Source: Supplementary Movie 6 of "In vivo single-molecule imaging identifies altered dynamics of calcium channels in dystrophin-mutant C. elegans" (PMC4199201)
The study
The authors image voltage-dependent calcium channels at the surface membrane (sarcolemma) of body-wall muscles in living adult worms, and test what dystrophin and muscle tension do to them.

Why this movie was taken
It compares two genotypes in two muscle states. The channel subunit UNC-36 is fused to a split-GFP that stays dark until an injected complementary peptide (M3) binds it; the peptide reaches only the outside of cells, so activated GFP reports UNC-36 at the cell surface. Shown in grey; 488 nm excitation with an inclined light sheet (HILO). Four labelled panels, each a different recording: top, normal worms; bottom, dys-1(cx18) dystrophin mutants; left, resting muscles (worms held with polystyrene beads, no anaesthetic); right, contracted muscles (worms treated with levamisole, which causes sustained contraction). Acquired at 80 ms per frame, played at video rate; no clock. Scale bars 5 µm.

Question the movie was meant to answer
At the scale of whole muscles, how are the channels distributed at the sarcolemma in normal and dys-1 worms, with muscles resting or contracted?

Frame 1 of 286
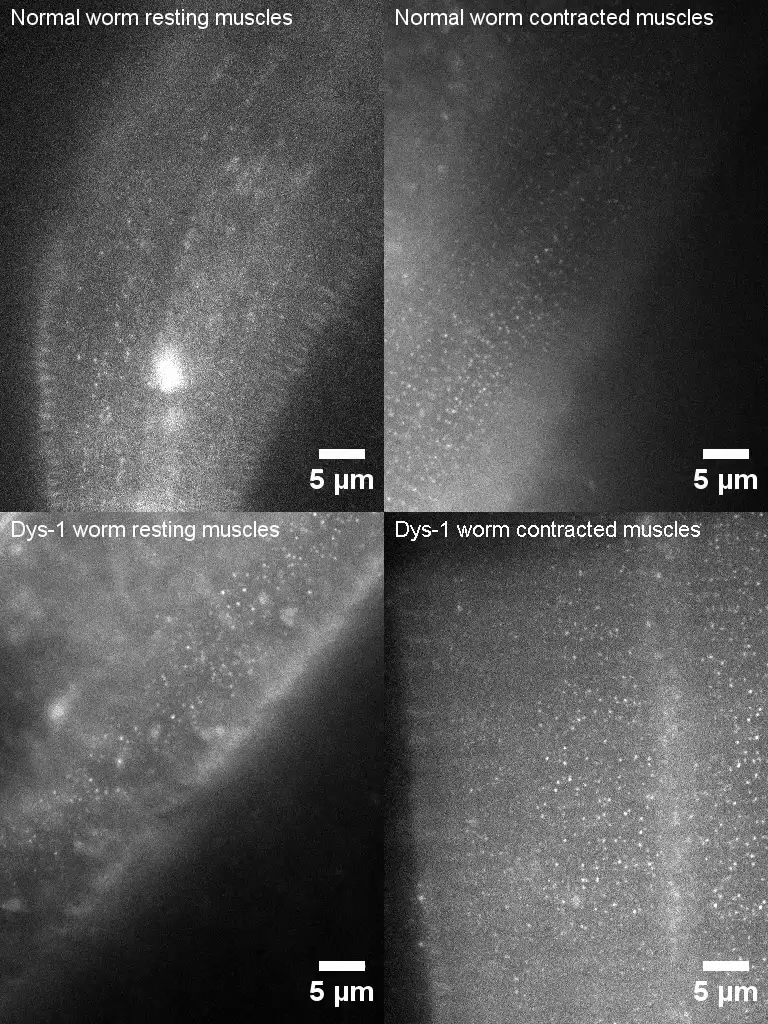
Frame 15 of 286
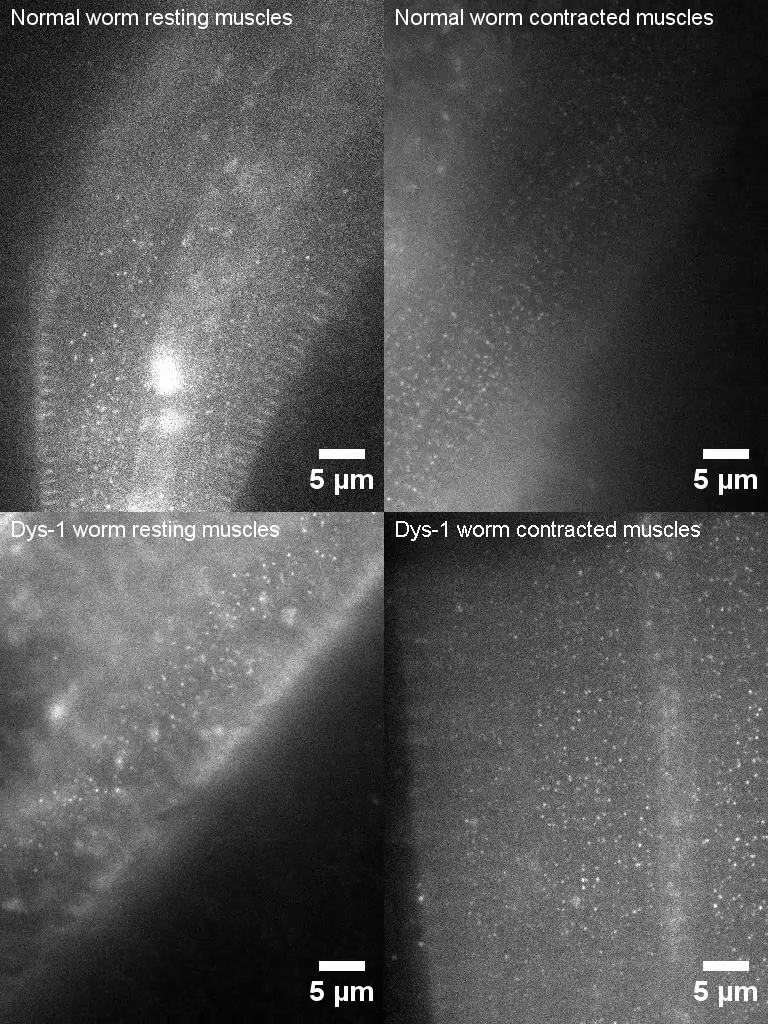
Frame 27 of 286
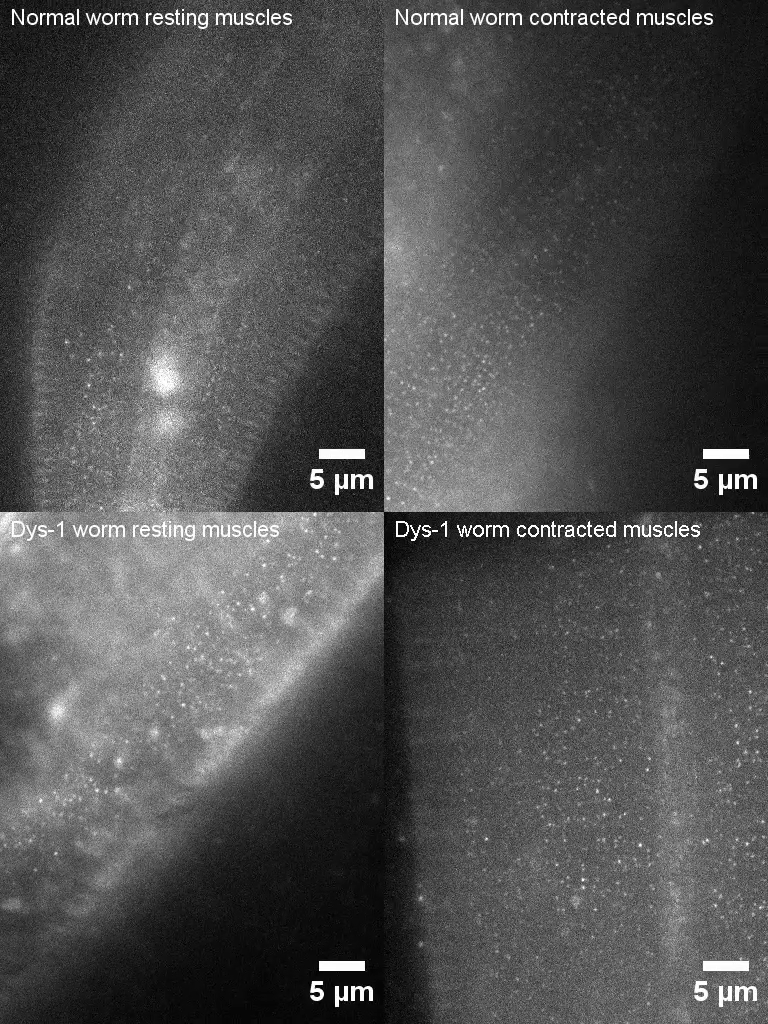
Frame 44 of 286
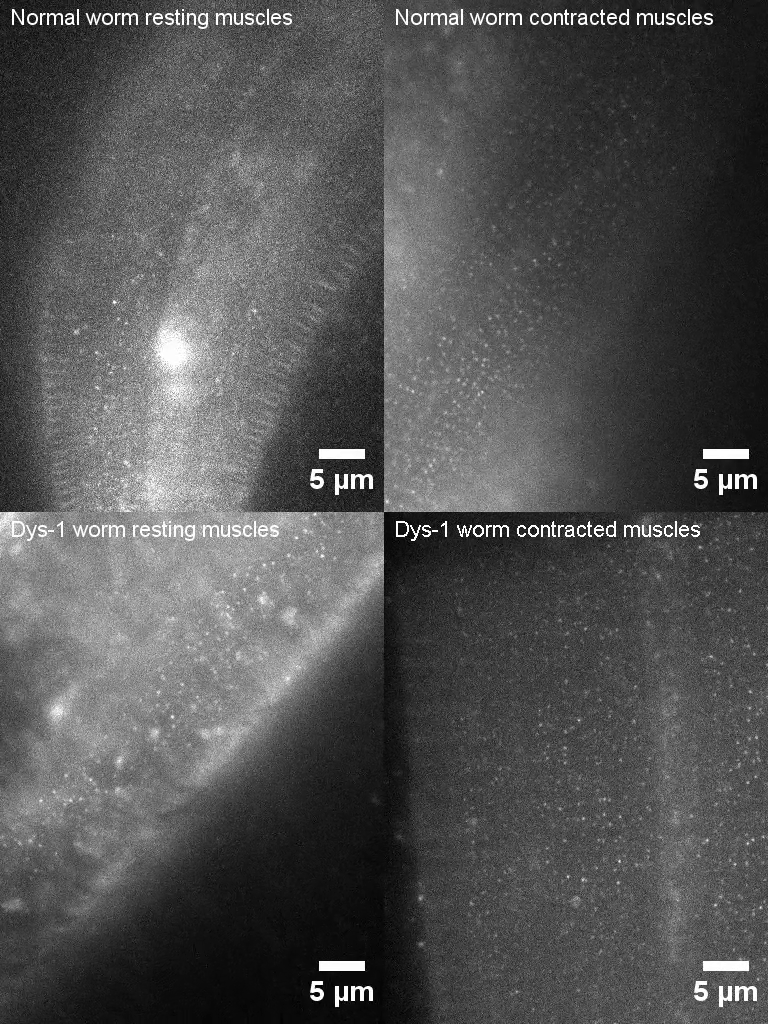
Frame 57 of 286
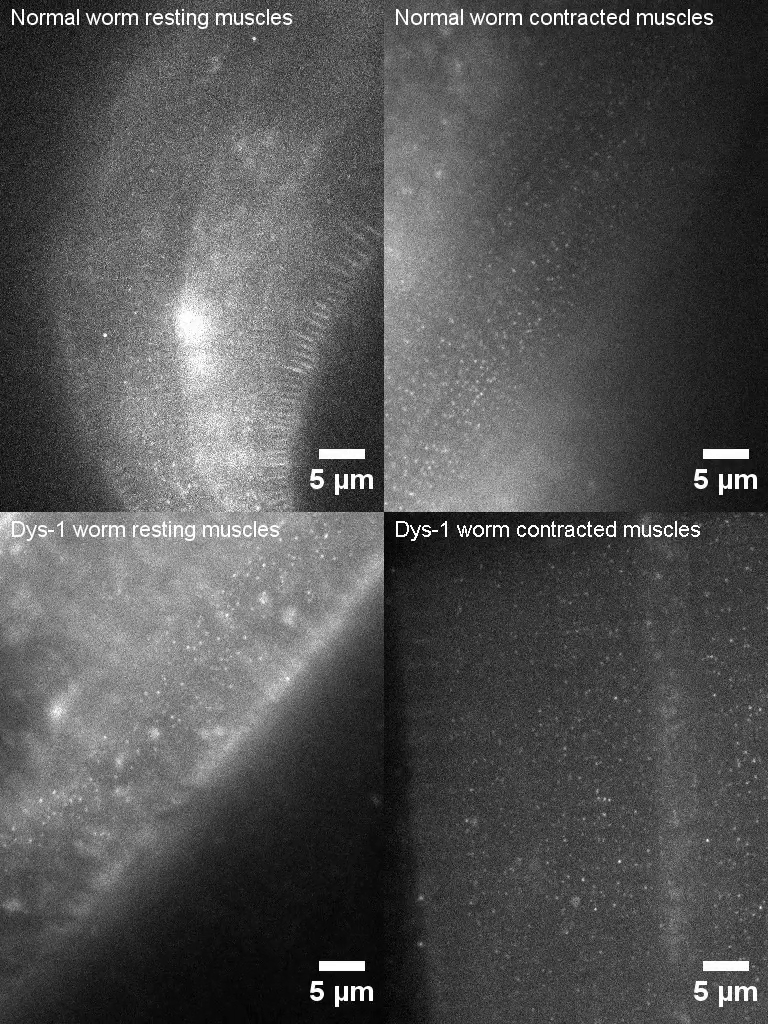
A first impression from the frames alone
Lengthwise rows of UNC-36 spots persist without dystrophin, with a spacing that matches both dense bodies and compressed cuticle annuli. Seen: the spots form short rows, about 1 µm apart along the row in contracted dys-1 muscle and 1.2–1.6 µm in contracted normal muscle. Known: dense bodies stand 1.0–1.5 µm apart within rows, and L-type channels lie near them. The notes favour that lattice. A second ruler also fits: the cuticle annuli in the resting normal worm crowd from about 1.3 to 0.9 µm when that side shortens, and faint transverse lines are visible toward the body edge of the contracted dys-1 worm. In C. elegans, hypodermal attachment structures over muscle run in circumferential bands related to the annuli. Inference: the channels sit either on the dense-body lattice or at sites registered to the muscle–hypodermis–cuticle attachment. In both cases the order would not need dystrophin. The smaller dys-1 spacing could simply mean greater shortening.

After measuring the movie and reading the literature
Calcium-channel rows survive without dystrophin, as published
In the one contracted dystrophin-mutant worm filmed, calcium-channel spots still line up lengthwise along the muscle; a regular 1 µm spacing and a match to the skin rings were not found, and the paper already shows the rows.

Body-wall muscle of C. elegans is obliquely striated: dense bodies, which anchor actin to the membrane, stand in nearly lengthwise rows (established knowledge). The question was whether channel spots keep lengthwise rows without dystrophin, and whether cuticle rings could set their spacing. The decisive test, a dense-body or attachment marker in the same worm, cannot be run on these movies.

Rows are present in the one contracted dys-1 worm (1 of 1; 2 of 2 fields when all frames are used). Neighbours line up at 0-2° from vertical, beating a null that keeps local density and minimum spacing (z 5.1 left, 5.5 right; null 3.3-3.4). The body edge lies at 2.8°. Against this, 20 frames alone on the right chose 110°, late frames alone on the left were at the limit, and stricter lattice tests found nothing lengthwise. In the resting dys-1 worm lengthwise rows were not shown, so the claim covers contracted muscle only. Contracted normal muscle (z 8.2) and Movie 4 (z 13.9) are better ordered; Movie 5 is borderline. Movie 3 is the same recording as the contracted normal panel, not a repeat.

A 1 µm spacing in dys-1 is not established. It is the best fit, but no better than randomised spots (pooled z 1.8, null 3.2). Simulations show a tight 1 µm period would have been found (12/12), a loose one usually not (2-3/12). Contracted normal muscle does have a period, 1.45 µm. The proposed greater shortening in dys-1 is therefore unsupported; the paper's pooled distances run the other way, 628 against 546 nm.

The cuticle idea is not supported. Rings in the resting normal worm crowd to about 1.0 µm, but transverse lines in the contracted dys-1 worm are 2.6-2.7 µm apart. None of 11 registry tests was significant, though one reached p=0.07. Registry of 30% of spots would have shown in 19 of 20 simulations; weaker registry remains possible.

The ordinary explanation fits best: channel domains on the sarcomere lattice. The paper shows UNC-36 strips between dense-body rows (Fig. 3f) and similar strips in fixed dys-1 muscle (Fig. 6a), and says whole-muscle distribution looks alike, citing this movie. Supplementary Fig. 6 shows dispersion in all four conditions but ignores direction. That the live rows are those strips is inferred. Reduced regularity without dystrophin remains a guess from one worm per condition.

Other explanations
1. Spots registered to cuticle annuli or hypodermal attachments (about 5%). For: in Movie 4 the annuli (1.73-1.83 µm) are about twice the in-row spacing (0.91 µm); one dys-1 test reached p=0.07. Against: lines 2.6-2.7 µm apart in the tested panel; 0 of 11 registry tests significant; registry of 30% or more of spots at that period would have been seen in 19/20 simulations. Weak registry, or attachments not aligned in transverse planes, remain untested.
2. Camera-column or display artefact (about 5%). For: dys-1 rows lie at 0-2°, the pixel axis. Against: body edge is 2.8°; contracted normal, Movie 4 and Movie 5 show no excess at 0° as best angle and follow the body.
3. Chance alignment (about 5%). Against: beats the hard-core jitter null on both sides. For the 1 µm period this rival stands: it is not distinguishable from chance.
4. Rows on the dense bodies themselves. EGL-19::mCherry was reported near dense bodies; Fig. 3f places UNC-36 between the rows. The movie has no marker and cannot decide.

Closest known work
Nearest: PMC4199201 (source, opened): rows with dystrophin (Fig. 3f) and without (Fig. 6a). Left over: row angle measured in one live dys-1 worm, and negative tests for period and annulus registry, which add no new biology. PMC2788698 (opened, passages): EGL-19::mCherry puncta near dense bodies overlapping SLO-1; dys-1 reduces SLO-1 localisation; no EGL-19 in dys-1 in the passages read. PMC2928805 (opened, passages): dystrophin complex tethers SLO-1 near dense bodies with L-type channels; no spacing read. PMC8937234 (opened, passages): EGL-19 puncta intensity unaltered in shn-1; different gene. PMC10010689 (opened, passages): hemidesmosomes over muscle, meisosomes laterally; nothing on channels in passages read. PMC3096668 (opened, passages): dense-body and M-line patterns. PMC12703992, PMC11383985: abstracts only.

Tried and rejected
2D pair-correlation, look-elsewhere corrected: significant in contracted normal only; a small lateral dys-1 set (70 spots) just missed (5.59, null 5.61). 2D structure factor: contracted normal S 16.5, null 10.2; dys-1 left not significant, right marginal (p=0.033) at an oblique wavevector. These proved too strict for loose rows, so collinearity was used; it was chosen after they failed, though it found simulated rows in 12/12 runs in every setting. First Movie 5 run used a wrong scale (bar read as 28 px) and its 1.51 µm period was discarded; redone with 66 px. Annulus fits of 3.5-4.0 µm (resting right edge), 3.42 and 0.7 µm (Movie 4) and 0.7 µm (resting lower right) look like misplaced lines or multiples and were not used.

